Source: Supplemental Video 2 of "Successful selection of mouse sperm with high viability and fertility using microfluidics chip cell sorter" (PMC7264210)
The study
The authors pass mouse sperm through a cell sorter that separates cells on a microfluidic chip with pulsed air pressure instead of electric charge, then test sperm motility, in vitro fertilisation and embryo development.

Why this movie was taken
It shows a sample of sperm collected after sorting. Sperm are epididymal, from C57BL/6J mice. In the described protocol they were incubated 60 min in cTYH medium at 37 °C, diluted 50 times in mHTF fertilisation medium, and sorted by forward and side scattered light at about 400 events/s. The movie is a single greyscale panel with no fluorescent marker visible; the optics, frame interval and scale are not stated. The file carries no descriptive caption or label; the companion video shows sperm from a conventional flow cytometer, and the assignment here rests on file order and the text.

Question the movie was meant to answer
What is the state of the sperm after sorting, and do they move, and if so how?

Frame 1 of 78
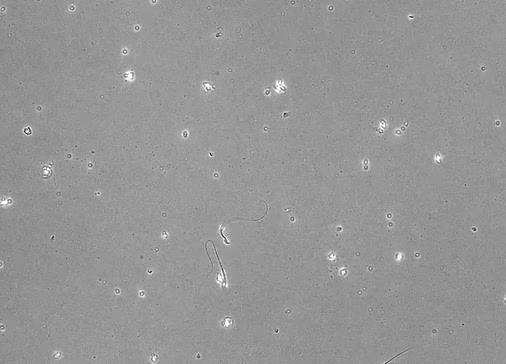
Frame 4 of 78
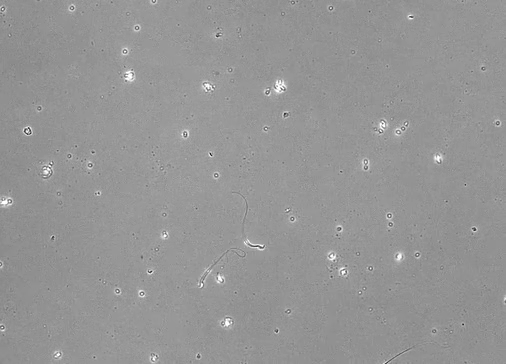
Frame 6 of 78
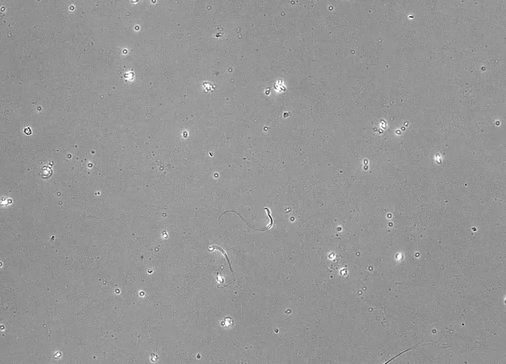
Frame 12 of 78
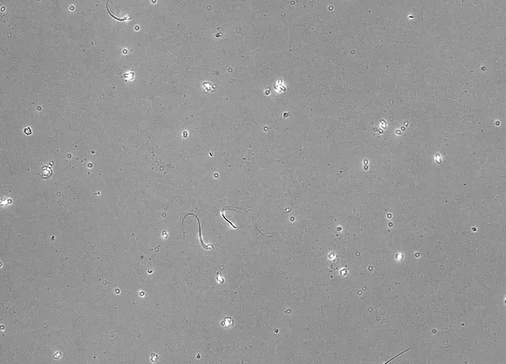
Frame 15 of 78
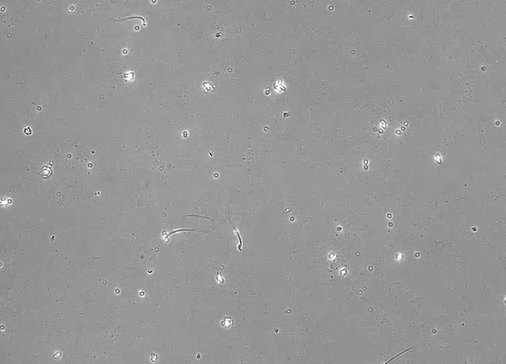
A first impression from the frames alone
Neighbouring sperm turn in opposite senses throughout the movie. Following head direction across the contact sheets, the upper central sperm points right, up, left and down in repeating order (anticlockwise as displayed), while the lower one goes down, left, up and right (clockwise). Each cell's turning agrees with its sharper bend: the upper one's J at frame 31 redirects the front anticlockwise, and the lower one's hairpins at frames 59 and 67 redirect it clockwise. The notes describe turning piece by piece and miss the opposite handedness. Mouse heads are flat and hooked, so two cells with the same dynein bias relative to the hook, lying on opposite faces, would turn oppositely. The other possibility is a real difference in signalling: one cell biased toward the hook and one away from it, which other work links to different calcium sources. The movie does not separate these because the lower cell's hook is usually blurred.

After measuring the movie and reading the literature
Two sperm circle in opposite directions
Two neighbouring mouse sperm in one movie circle in opposite directions, as earlier work describes for mouse sperm that do not roll and lie on opposite flat sides, although the side of one of these two cells could not be read.

What could not be tested comes first. The explanation needs the hook side of both heads, and only the upper cell's could be scored. The cause of the difference between these two cells is therefore inferred.

What is seen is clear. Of three free motile sperm in one movie, two circle, in opposite senses. I marked head tip and midpiece end in the 73 unique frames (five repeat). The upper cell makes about 5.7 anticlockwise turns as displayed, the lower about 5.8 clockwise. Headings jump widely with the beat, so I also asked which signed rotation fits best without unwrapping: one turn per 13.8 frames anticlockwise and one per 9.8 clockwise, both beyond every shuffle. Cell positions, refined automatically from rough seeds, give the same signs and periods overall and in each third of the movie. An aliased alternative would need several times more travel per frame. The lower cell is less steady: its heading shows no clockwise progress in the first few frames and pauses near frames 41-48, and its areal steps in the first third are evenly split. The third cell, roughly marked, shows no net turning.

The claim that each cell's sharper bend agrees with its turning is weak. The midpiece bends equally both ways. Traces of the proximal flagellum lean anticlockwise in the upper cell; in the lower they lean clockwise, but significantly only after failed traces are dropped.

The upper cell's head kink lies on one side in 59 of 65 scorable frames, whatever the beat phase, so it keeps one face toward us. The lower cell's head is blurred and its apparent curl follows the bend.

The likely explanation is in print. Mouse sperm that do not roll circle anticlockwise with the right cheek down and clockwise with the left cheek down, without exception in more than 50 cells (PMC4354980); later papers restate it (PMC6023239; PMC9502204). Two neighbours circling oppositely are expected whenever they lie on opposite faces. This supports the first reader's first hypothesis by precedent, not by measurement here. A calcium difference has no positive evidence but is not excluded.

The source paper uses the movie only to show motile sperm after sorting, and none of its five figures reports turning or head side. The companion movie shows one head-fixed cell and cannot test it. The observation is real, ordinary and already described; a recording with both heads in focus would close the gap.

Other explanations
1. Same face down, opposite flagellar bias from different calcium states: about 7%. For: L's hook is unresolved. Against: no calcium readout, and published sidedness predicted direction in >50 cells without exception. Not excluded by this movie.
2. One or both cells loosely attached and spinning: about 7%. Published tethered spinning follows the same side rule, so this would change the mechanics rather than the sidedness account. Against: both orbits drift across the field.
3. Stroboscopic aliasing: about 3%. For: the beat is sampled only every 2.7-2.9 frames and ten L steps exceed 150 degrees. Against: path and heading agree in sign and period, and the alternative needs several-fold larger steps. The frame interval is unknown, so it cannot be closed fully.
4. Chance or marking error: about 2%. Against: automatic centroids agree.
5. Each cell driving the other through the fluid: about 1%. Against: different periods.

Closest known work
Nearest: PMC4354980 (opened), Episodic rolling and transient attachments create diversity in sperm swimming behavior, 2014. Same: free mouse sperm, non-rolling cells circle, direction set by the cheek facing down (right CCW, left CW), >50 cells without exception. Differs: high-speed imaging with sidedness scored; not chip-sorted cells. Left as new: only that two sorted cells in one field show both senses, which that rule allows.
PMC6023239 (opened), holographic imaging, 2018: non-rolling mouse sperm stay on one cheek and circle CW (left) or CCW (right). Its 'always CW' path chirality refers to roll cycles, not flat circles.
PMC9502204 (opened), CABYR and 4D movement, 2022: restates the cheek rule; its conserved CW chirality again concerns roll cycles.
Searches for pro-hook/anti-hook calcium work did not return the paper expected, so that link was not tested.

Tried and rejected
Midpiece sagitta as bend bias: it found the beat (periods 2.7 and 2.9 frames) but no mean bias in either cell, so frames 31, 59 and 67 are selected examples. Automatic flagellum tracing looped or left the cell in many frames; 12 of 73 U and 17 of 73 L traces were dropped, and without that step L's bias is not significant. Hook scoring in L failed because its head appearance follows the bend. A numerical hook calibration on the companion movie was not completed; only its stills were compared. The companion movie cannot test turning. Frame interval and scale are not available.

